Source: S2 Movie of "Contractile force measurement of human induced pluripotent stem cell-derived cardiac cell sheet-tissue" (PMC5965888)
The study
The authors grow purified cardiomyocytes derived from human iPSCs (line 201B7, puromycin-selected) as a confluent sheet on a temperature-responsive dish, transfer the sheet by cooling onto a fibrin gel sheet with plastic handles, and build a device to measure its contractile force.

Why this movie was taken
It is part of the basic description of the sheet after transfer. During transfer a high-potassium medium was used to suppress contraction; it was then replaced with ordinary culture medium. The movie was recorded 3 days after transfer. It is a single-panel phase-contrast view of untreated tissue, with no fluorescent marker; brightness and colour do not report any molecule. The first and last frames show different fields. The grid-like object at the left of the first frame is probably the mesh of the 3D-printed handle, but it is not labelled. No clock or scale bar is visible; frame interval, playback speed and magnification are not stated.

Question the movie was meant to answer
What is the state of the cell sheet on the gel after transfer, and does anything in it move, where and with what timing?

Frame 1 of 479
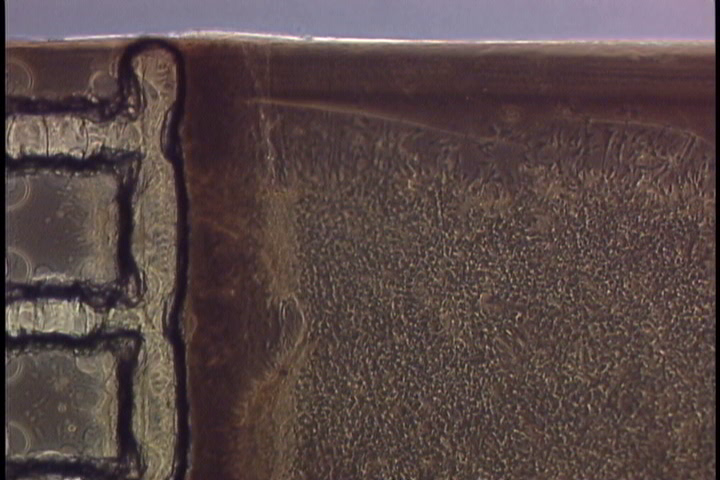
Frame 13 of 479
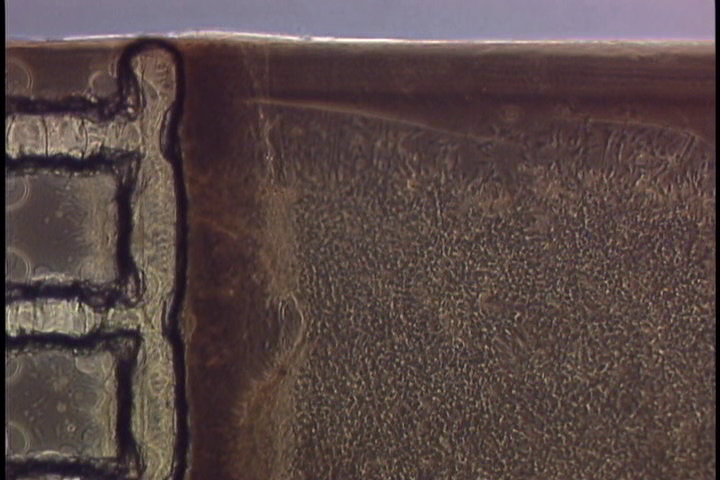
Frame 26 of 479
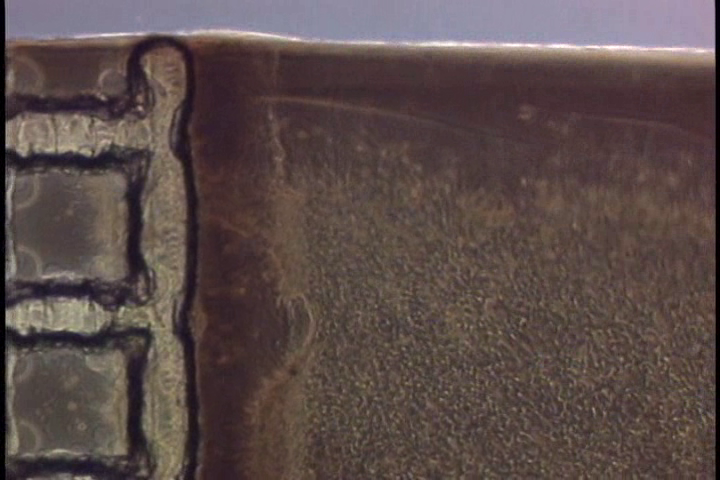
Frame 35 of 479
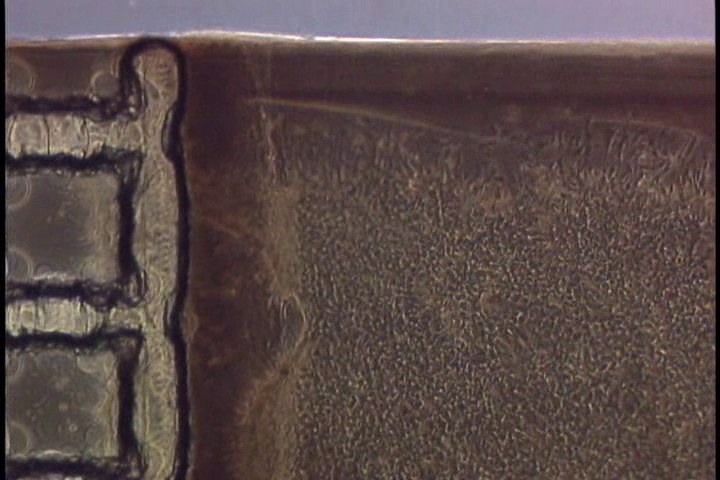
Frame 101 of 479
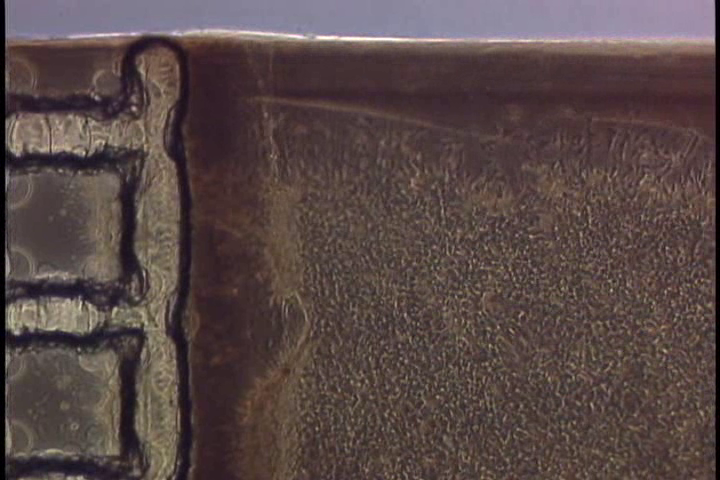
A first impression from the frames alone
A gel inclusion comes into focus when the sheet contracts, while neighbouring cells lose focus. At rest (1, 41, 69, 110, 178) the inclusion is a diffuse blob. At or just after peak (55, 123, 191) it becomes a compact, sharp-edged ring, while the margin cells beside it, crisp at rest, blur. Motion blur or compression alone would not sharpen a displaced object. The inclusion and cells therefore probably lie at different depths, and contraction moves this strip of gel through the focal plane. This is stronger evidence for out-of-plane bending than blurring cells alone. Inference: cells on one face of the gel make it behave like a bending bilayer, so a device that measures in-plane pull would miss some of the mechanical work.

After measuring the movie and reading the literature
Beating heart sheet brings buried object into focus
In one lab-grown human heart-cell sheet on a slab of gel, a small object near the edge sharpened at all seven beats measured while nearby cells blurred, so the edge probably moves up or down as well as inward, though no height was measured.

The decisive tests, a focus series or a side view, do not exist for this movie, so what follows is focus and geometry from one tissue and one object.

The first reader saw correctly. A small round object in the cell-poor gel is a faint disc at rest and a bright-edged ring at contraction. Its fine contrast rose 2.0-2.3x in 7 of 7 beats, peaking 0-3 frames after maximum displacement, while blank gel changed little. Cells followed with their own margin kept 46-50% of resting sharpness, also in 7 of 7. An earlier cell patch exaggerated the drop and was discarded.

Motion blur does not explain it: in nine peak frames from five beats the object is nearly still and sharp. That the cells too are nearly still was checked in one beat, and their softness by eye in two. Brightness is steady. Codec blocks may add to the cell blur.

Geometry agrees. At one column the cell margin moves inward about 40 px, the rim 15 and the object 6, in 7 of 7 beats, roughly 200, 75 and 30 um by the bar in Fig 4C. In the S3 Movie a glint appears on the upper indented rim in 5 of 5 beats.

Some measurements help less. The object's measured radius hardly changes. Object and cell sharpness correlate at only -0.47 over all frames, using the flawed patch. A second-field speck is sharp in mid-relaxation, but its upstroke pass is not established. Sharpness in the dish-attached sheet is steady, but I did not measure its beating.

I infer that contraction moves the edge out of the focal plane. Methods place cells upward on an inverted microscope, and cells cover one face. If the object is inside the gel it lies below them, so the edge would be rising; the mirror image fits the pixels equally. Bending by a one-sided contractile layer is the natural cause, but handle rocking or gel thickening is untested.

The claim about lost mechanical work is not supported: this tissue is unloaded, and the device clamps it vertically. S1 Fig already blames 'vertical shaking' for noise in a horizontal device with rat cells, and vertical mounting reduced that noise. Muscular thin films already use beat-by-beat bending as a readout. What remains new is the focus exchange in this type of tissue, a modest new case of a known kind.

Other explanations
Percentages are not exclusive.
1. Compression or motion blur only (about 4%). Codec blocks at peak may worsen cell blur, and stillness of the cells was checked in one beat only. But neither doubles the contrast of a displaced object in 7/7 beats.
2. Brightness or exposure change (about 2%). Background 60 vs 57; blank gel little changed.
3. Rigid rocking of tissue plus handle rather than bending (about 25%). The handle slides about 25 px. Against it as sole cause: the rim bows at peak in the second field; the weaker near-handle blur is from a patch not tracked to its own motion.
4. Thickening of gel squeezed in-plane (about 25% as contributor). Not separable without a side view.
5. Surface shear, cells dragging the top of the gel while deeper gel lags. Explains 40 vs 6 px without tilt, but not the focus exchange; may coexist.
6. Object above the cells and edge moving down (about 25%). Mirror image; the pixels cannot tell. Disfavoured only by the mounting in Methods and by the untested reading of the S3 glint.

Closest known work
Nearest opened: PMC4725954 (passages). Muscular thin films: cardiac tissue on one face of a film changes its curvature at each beat, and stress is calculated from it by a modified Stoney equation. Same: one-sided contractile layer bends its support. Differs: PDMS films used as the readout, not a fibrin slab with handles.
PMC5965888 (source, opened): same tissue design; reports vertical shaking as noise (rat tissue, horizontal device), not the focus exchange.
PMC10643565 (opened for four terms, no match; otherwise abstract only): 3D contractility of cardiomyocyte clusters, calling 2D methods ill-suited.
Lind et al. (source ref 68) deflecting laminar tissues: described in the source, not opened.
Left as new: only that an inclusion and cells exchange focus at each beat in a fibrin-backed iPSC sheet. Searches found no such report but match titles and abstracts only.

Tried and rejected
First cell patch, moving with the inclusion, gave a drop to 27-32%; rejected because the cell margin moves about 40 px and leaves it. The -0.47 correlation used that patch. Object radius as a defocus measure: nearly unchanged, counts mildly against. Near-handle patch: not tracked to its own motion, so its 78-85% is only indicative. Second-field speck: upstroke pass not established because resting texture scores overlap. S1 as negative control: its beating was not measured. First script failed on an import. No height estimate attempted.

